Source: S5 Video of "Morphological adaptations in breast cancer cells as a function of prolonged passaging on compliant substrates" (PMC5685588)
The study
The authors culture human breast cancer cell lines on collagen I-coated polyacrylamide gels of different stiffness, or on standard tissue culture plastic, and measure attachment, proliferation, shape and spreading. They ask whether the substrate on which cells were previously grown matters for how they behave on a given stiffness.

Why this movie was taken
It is one of a set of live recordings begun immediately after seeding. MDA-MB-231 cells were first grown on a soft 1 kPa gel for three passages (9 days in total, re-passaged every 3 days), then harvested and seeded onto a new 1 kPa gel. Other movies in the set show other combinations of previous and new substrate. Single panel, transmitted light (called brightfield in the methods, phase contrast in some figure legends), 20X objective, no fluorescent marker. Images were acquired every 15 s for 5 h; this file has only about 45 frames, so it is probably subsampled, and its exact frame interval is not stated. No clock or scale bar is visible in the frames supplied.

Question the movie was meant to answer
What do the shape and area of these cells do after seeding on the soft gel, and with what timing?

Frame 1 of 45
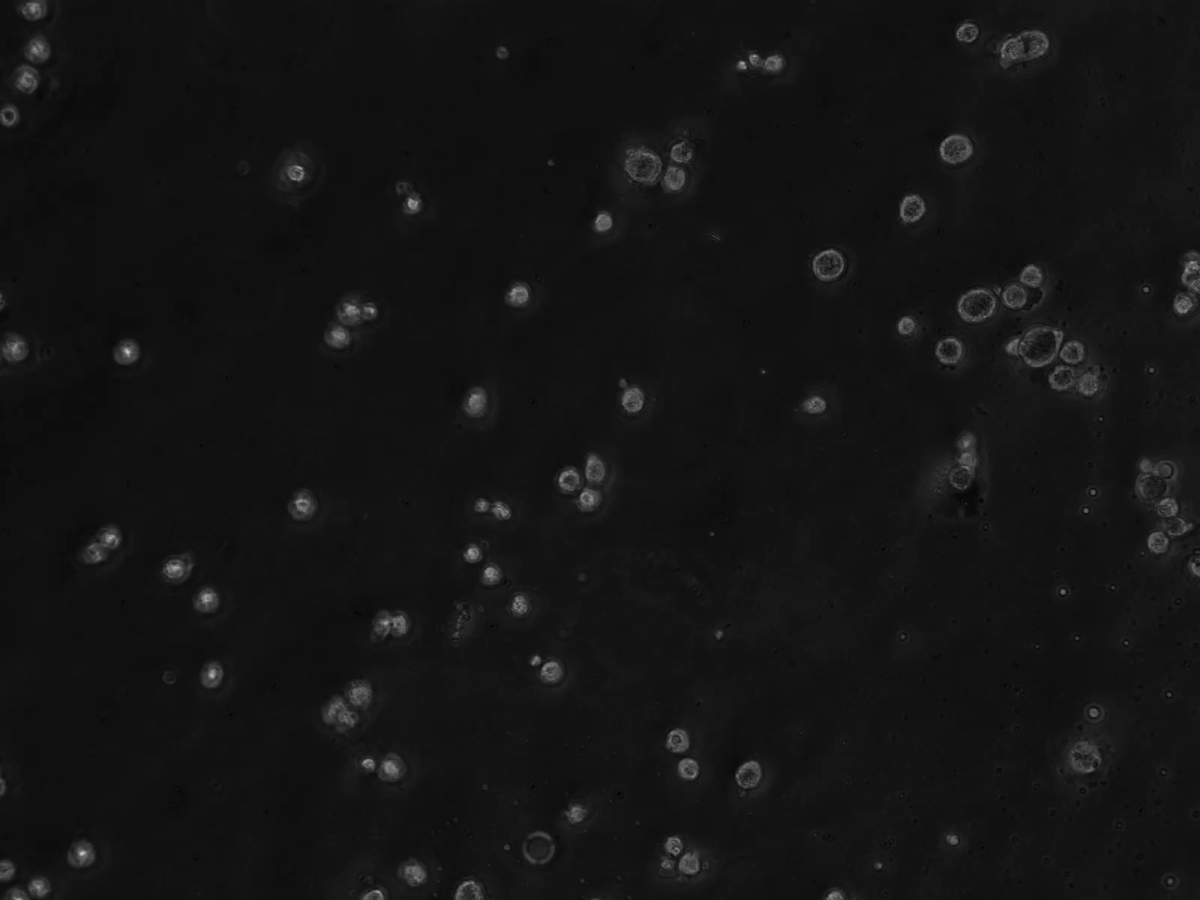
The system is a set of MDA-MB-231 cells, a mesenchymal-like, invasive human breast cancer line, just seeded on a collagen I-coated 1 kPa gel. Cells of this kind normally grip collagen through integrins, chiefly α2β1. Bound integrins link to actin, whose polymerisation pushes the membrane outward while myosin pulls on the adhesions. In many adherent cells, a soft gel yields to that pull, so adhesions mature poorly and spreading is limited. Because these cells already spent nine days on 1 kPa, the experiment asks how a soft-adapted population changes shape and area on meeting the same stiffness again.

At this moment most cells are still in their post-harvest state. Nearly all are round with bright, refractile edges, as expected when cortical tension dominates and little membrane is pressed against the substrate. One small group right of centre already lies over a thin, dark, flat patch, which may be an early lamella or a flattened cell beneath it. Contact alone does not show firm attachment. Many cells sit singly, others in groups of two to several, probably from incomplete dissociation or chance settling. Diameters vary widely: the largest may be polyploid cells or tight aggregates, while the smallest bodies and a faint, empty-looking ring are probably fragments and a dying cell. Uneven focus across the gel makes apparent areas hard to compare.

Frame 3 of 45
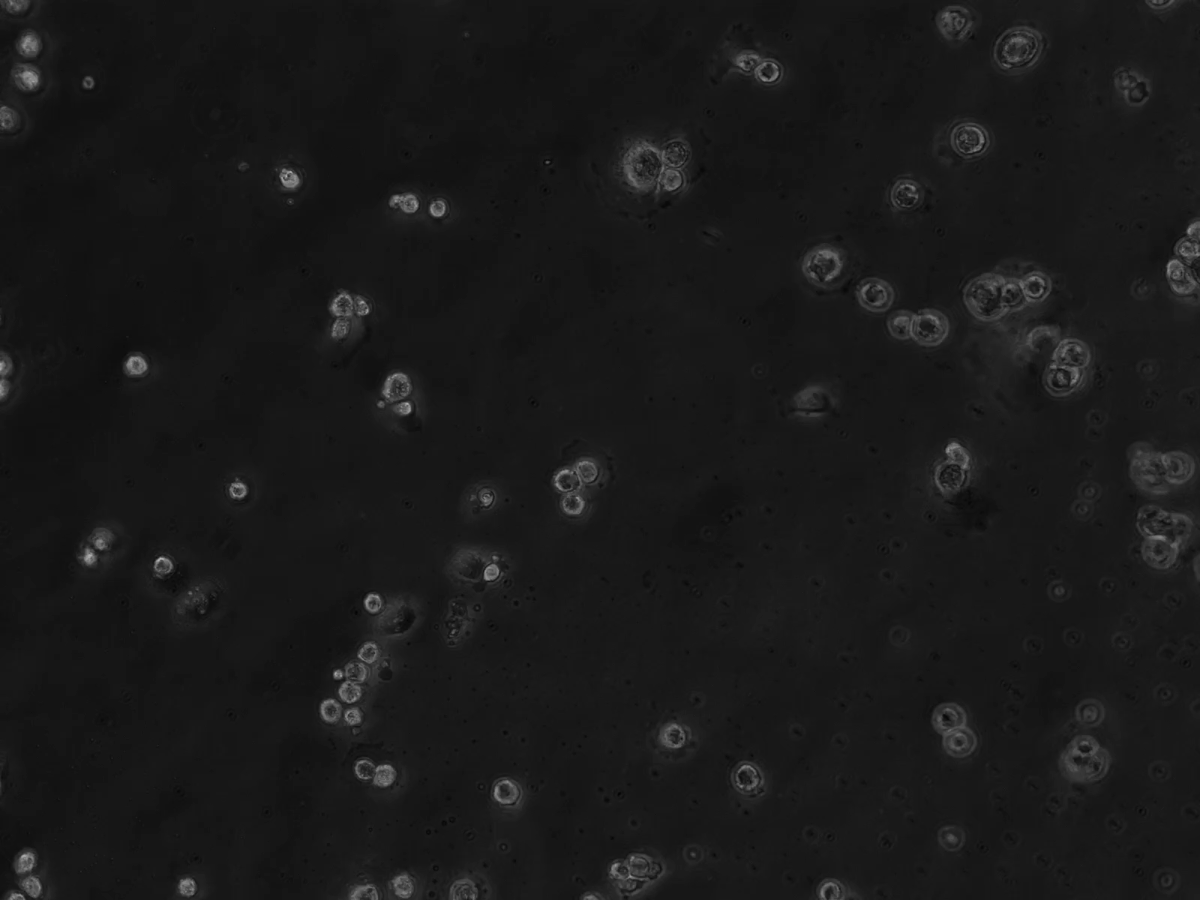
A minority of cells has begun to convert contact into spreading, while most remain round and weakly held. The largest change is right of centre: one of the biggest round cells loses its bright rim and flattens into a wide, hazy sheet, and a smaller cell nearer the centre sinks in place into a low patch. Left of the field's centre, one bright single cell does the same, and two more flat patches appear beside cells that are still round. Probably integrins on these cells have bound enough collagen for actin polymerisation to push the membrane outward, lowering the cell body and its refractility. Collapse of a dying cell could look similar, so continued extension or migration would be the test.

Many single cells have shifted or left, and others have arrived. Displacements this large in round, unpolarised cells suggest passive drift or rolling in the medium, not crawling. The faint ring noted earlier is gone, as expected of something unattached. The central trio has held its place and drawn closer. Focus changes in the last step, so I do not count the apparent enlargement of cells on the right that are still round.

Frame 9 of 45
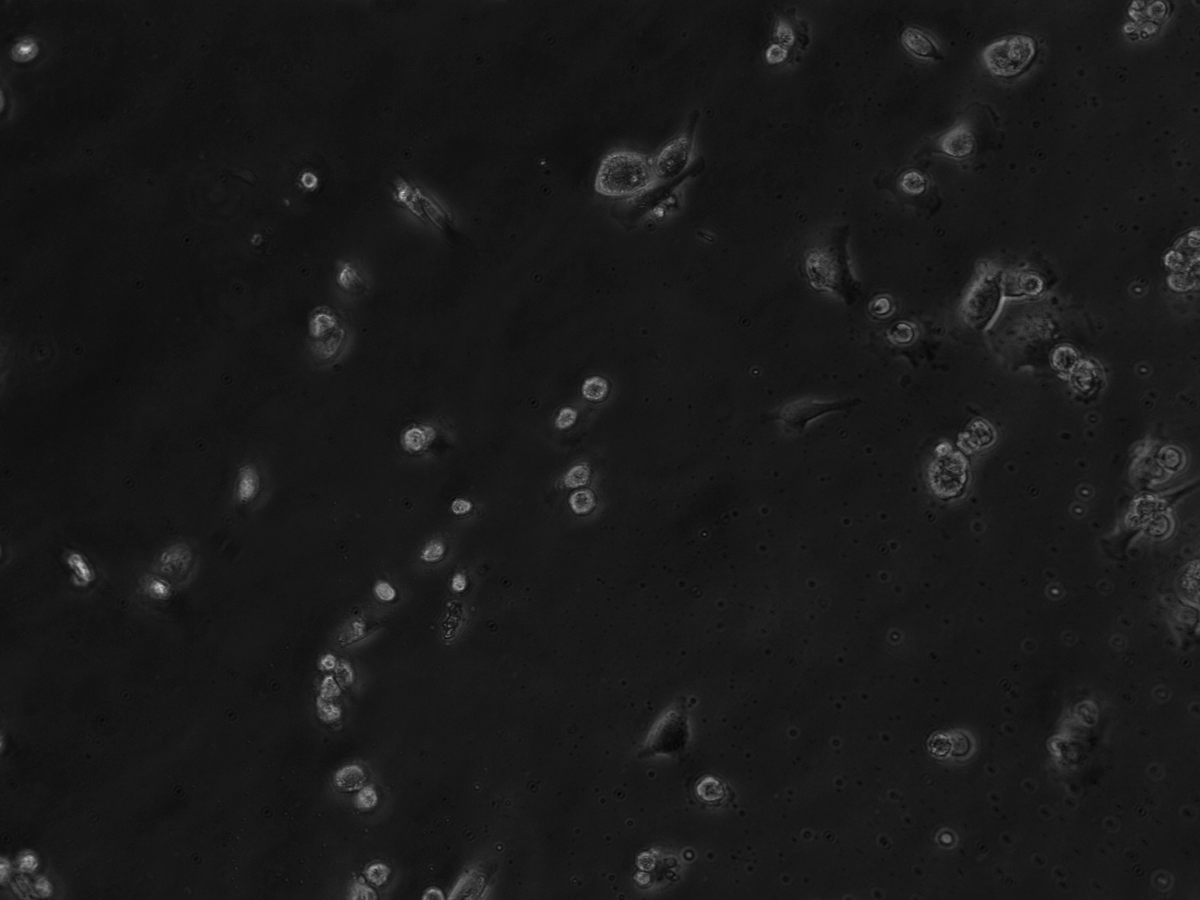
More cells are now turning adhesion into polarised shape, although many still stay round. Near the lower centre, a round cell dims and spreads in place, then takes on a pointed, triangular outline. The flat cell right of centre draws out into a tapered spindle, and others in the upper right and upper centre extend thin, dark lamellae. This continued extension favours active spreading over the collapse of dying cells. Probably integrin adhesions now hold well enough for actin to push out selected edges while myosin narrows the rest.

The grip can also be transient. Left of centre, a small cell spreads into a flat, ragged sheet beside a larger round one, then draws back against it until the two bodies overlap. In the central trio, one cell flattens briefly, rounds again and separates, so their earlier closeness did not become stable cohesion. Weak adhesions on the yielding gel could explain this reversibility, but stiffness effects need the comparison movies.

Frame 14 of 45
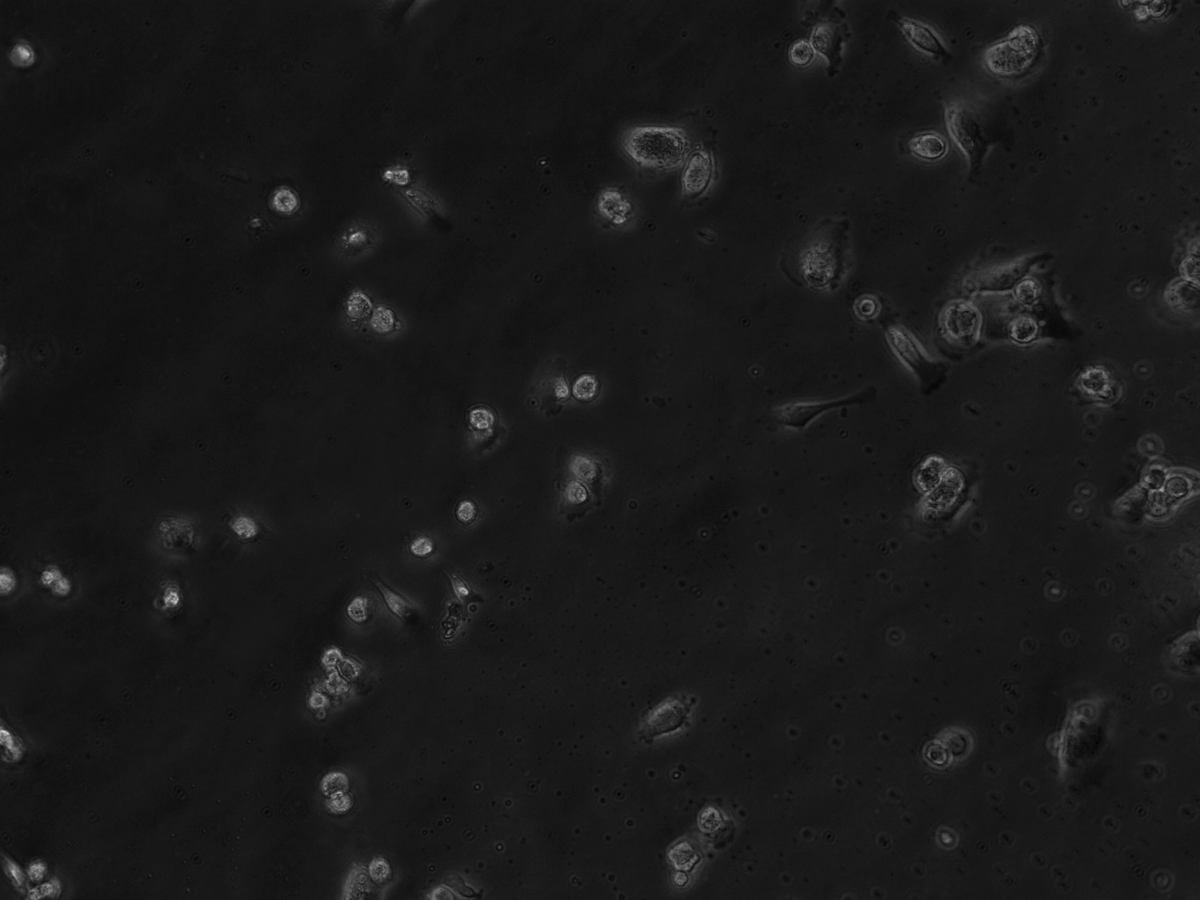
The population is splitting into cells that keep a polarised shape and cells that spread and then recoil. Right of centre, the established spindle persists, and a cell near it elongates into a second spindle with a broad, dark front. In the upper right, a cell that had only a thin fringe flattens into a large, pointed form. Probably these cells sustain actin-driven protrusion at selected edges while their adhesions resist myosin's pull.

Elsewhere contraction wins: the upper-left pair flattens, then rounds up again within a few frames, and the triangular cell near the lower centre retracts its points into a compact oval. Such reversals at constant stiffness suggest short-lived adhesions, though the gel's contribution cannot be isolated here.

Spreading also varies between neighbours. In the central group, one cell sends out a thin lamella beside a still-round partner, and the two round cells below gain thin margins. Left of centre, a round cell stays compact while the flat cell beside it spreads again for two frames, then draws in.

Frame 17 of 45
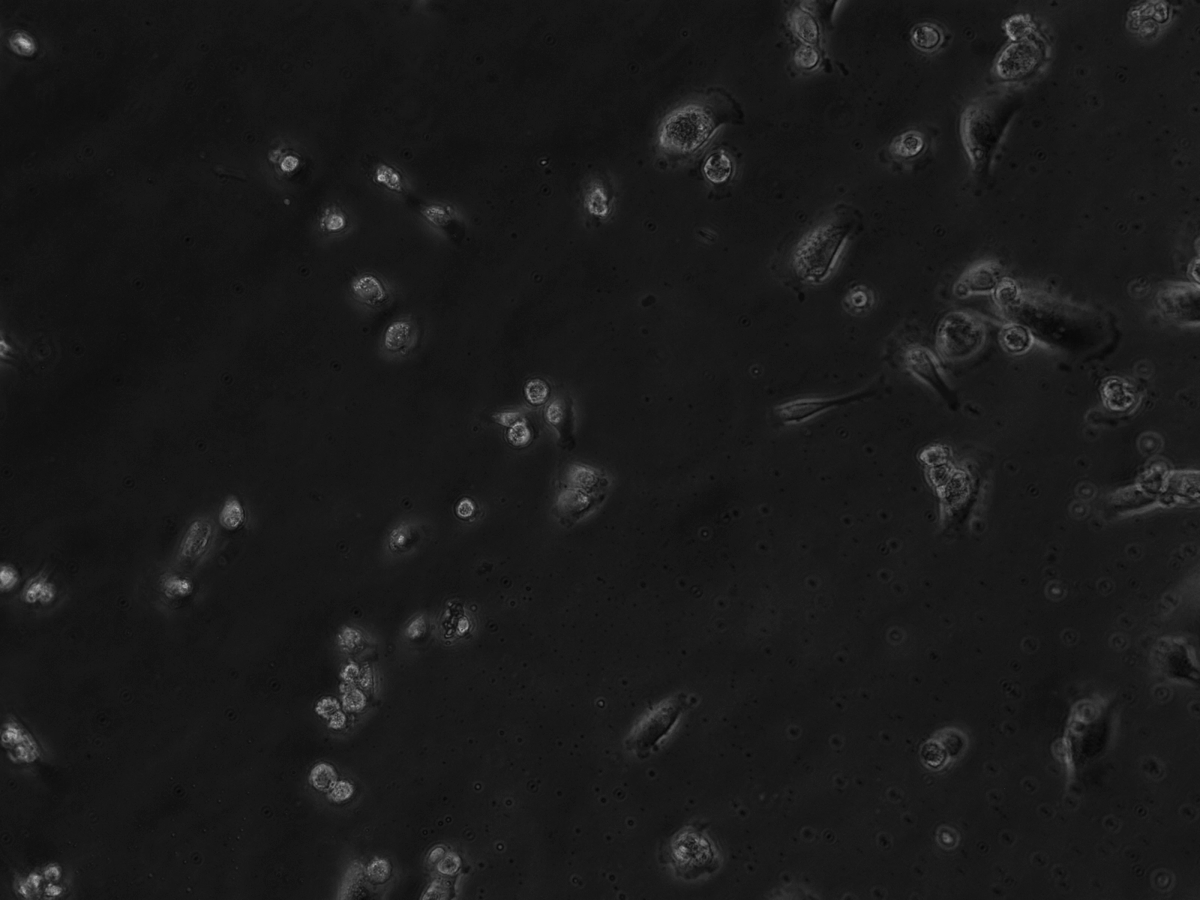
The population keeps cycling between protrusion and recoil, but some cells now organise protrusion into a clear front. In the upper centre, a large oval cell throws out a broad fan-shaped lamella and its body shifts the same way, while its smaller neighbour rounds up and separates. A cell right of centre gains a similar curved front, and one in the right-hand cluster stretches into a large flat sheet. These are probably lamellipodia, with branched actin pushing the membrane while adhesions give it traction.

Recoil is also reversible. The lower-centre cell that had compacted into an oval lengthens again, so its retraction was no lasting failure to adhere. The upper-left pair elongates, then rounds once more, now apart. Meanwhile a spindle left of the lower centre collapses, and one at the upper right rounds abruptly in the last step. Contraction that outpulls weak adhesions is the likelier cause; mitotic entry is possible for the upper-right cell, and division would test it.

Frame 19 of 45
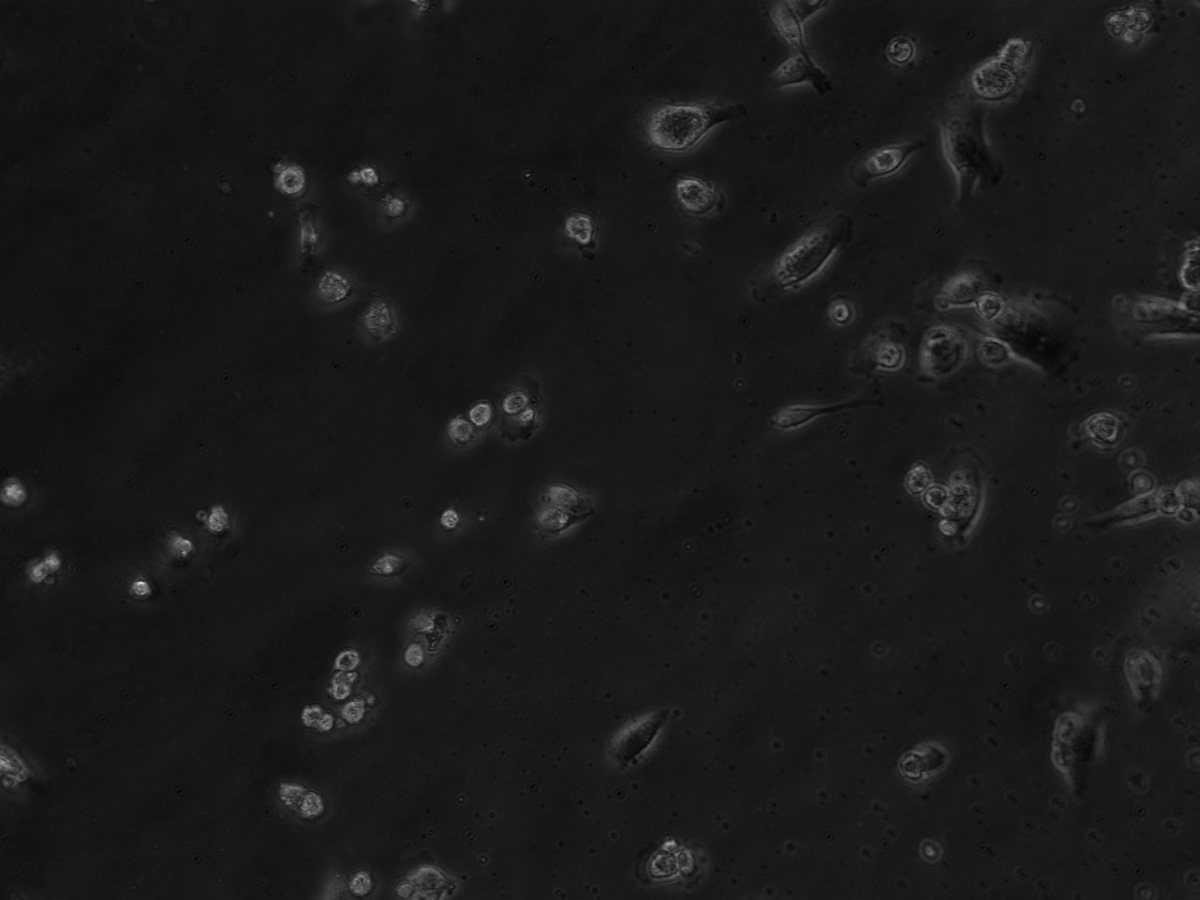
The cells keep redistributing protrusion and contraction, and the broad fronts seen earlier prove short-lived. In the upper centre, the large cell's fan narrows within two frames to a tapered process, probably as protrusion stops along its sides and myosin draws them in. Right of centre, a spindle pulls in its long tail and gathers behind a broad lamella at its opposite end. Its body advances relative to its neighbours, as expected of crawling by rear release.

Neighbours remain out of step. In the upper left, a stretched cell rounds while a nearby round one elongates; left of centre, a flat cell between two round ones recoils into a compact body. The upper-right cell I flagged for possible mitosis stays round and undivided, so both readings remain open; a different compact cell below it draws out into a bipolar spindle. The thin right-of-centre spindle and the lower-centre cell hold their shapes, so polarity can persist on this gel.

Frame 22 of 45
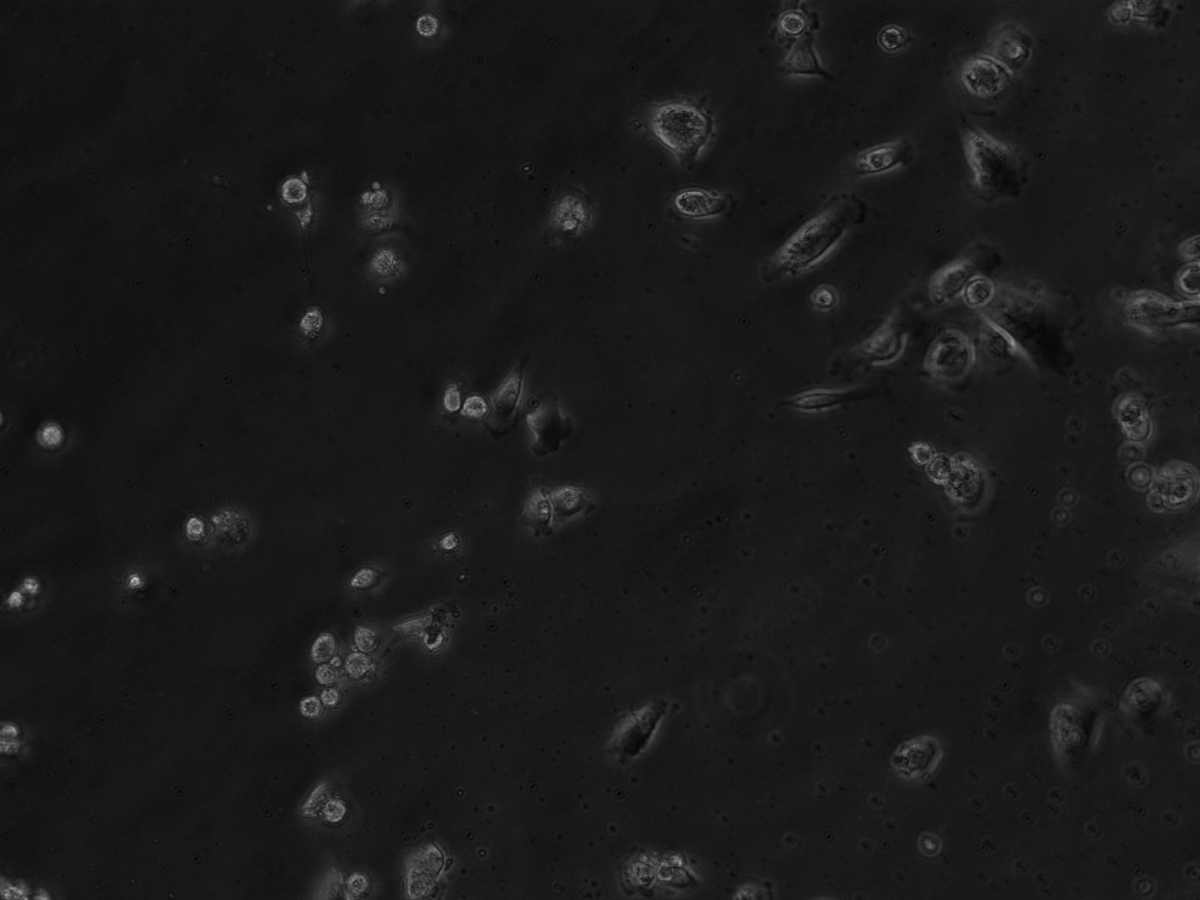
The cells keep spreading and recoiling out of step, but some protrusion now comes from cells that had been compact. In the central group, two cells flatten beside partners that stay round: one becomes a spindle, the other a thin, dark, many-pointed sheet that separates from it. Probably enough integrins have engaged collagen for actin to push out new margins. Right of centre, the cell that had just released its tail flattens into a crescent behind a widening lamella.

Contraction still interrupts spreading elsewhere. The upper-centre cell keeps its tapered process for two frames, then pulls it in at the last step. In the upper left, two cells lengthen together, then round within one frame; a stretched cell at the right edge also collapses into a compact clump. Fast recoil fits myosin tension outpulling weak adhesions, though adhesion loss was not observed directly. The upper-right cell flagged for mitosis puts out a point and then rounds again undivided, so transient contraction is now the likelier reading.

In the lower left, round cells form a tighter cluster; crowding or separation of overlapping cells could explain its extra visible bodies without division. The lower-centre cell remains polarised.

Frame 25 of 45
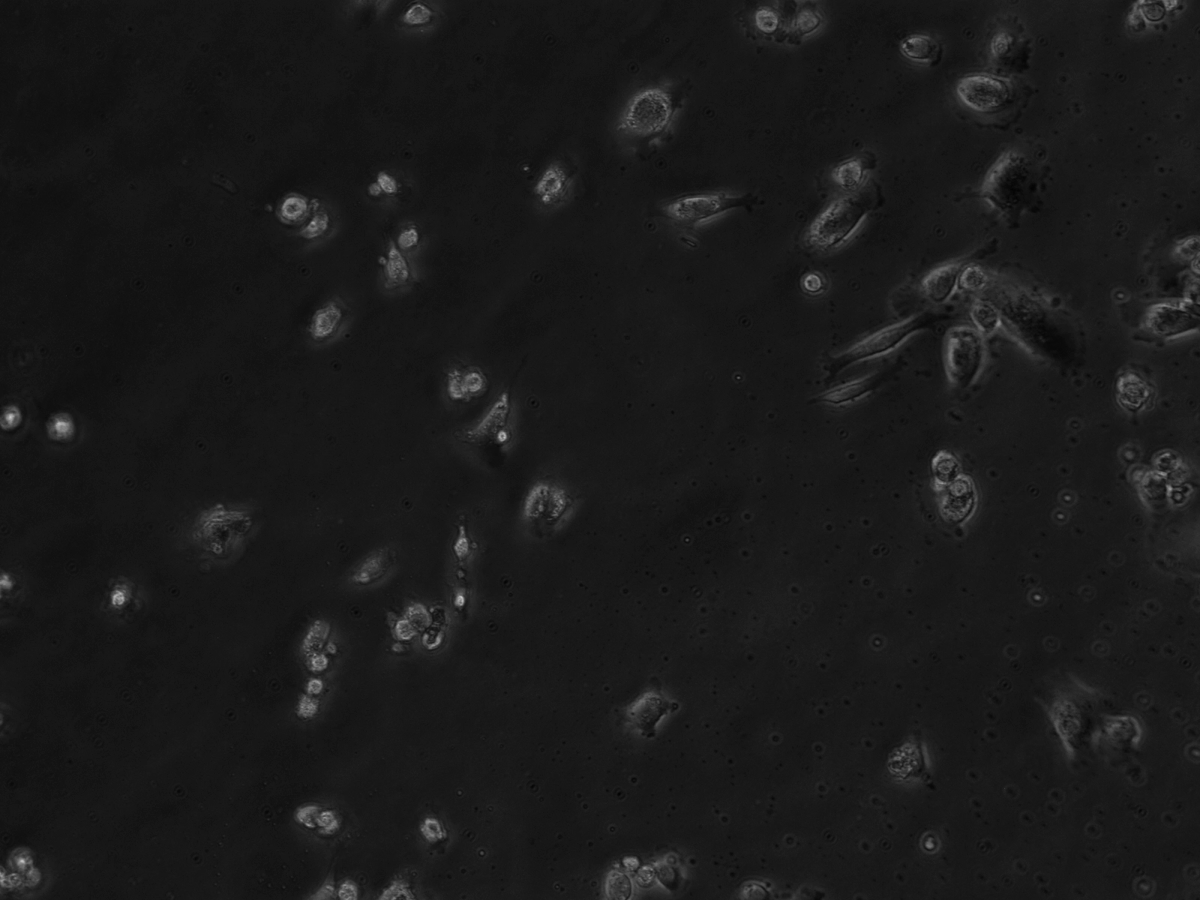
The cells that hold their shape longest now sit in the right-of-centre group, while elsewhere adhesion keeps giving way. There, the cell that had put out a broad lamella narrows into a long spindle beside the thin, persistent one, and a round neighbour elongates. Probably protrusion is confined to the ends while adhesions there resist myosin tension. Nearby cell bodies may help by offering extra contact, but I cannot test that here.

Contraction takes one or two frames. The lower-centre cell I called polarised shortens to a compact oval within one frame, then only partly re-spreads. The central pointed sheet draws in more gradually: it first thickens into a smaller, still ragged cell, then becomes a small bright body over a dark patch. Its round neighbour flattens briefly, then rounds.

Left of centre, a round cell meets its flat partner and the two broaden together. The lower-left cluster splits, some cells joining a contracted neighbour, so its earlier tightness was not stable cohesion.

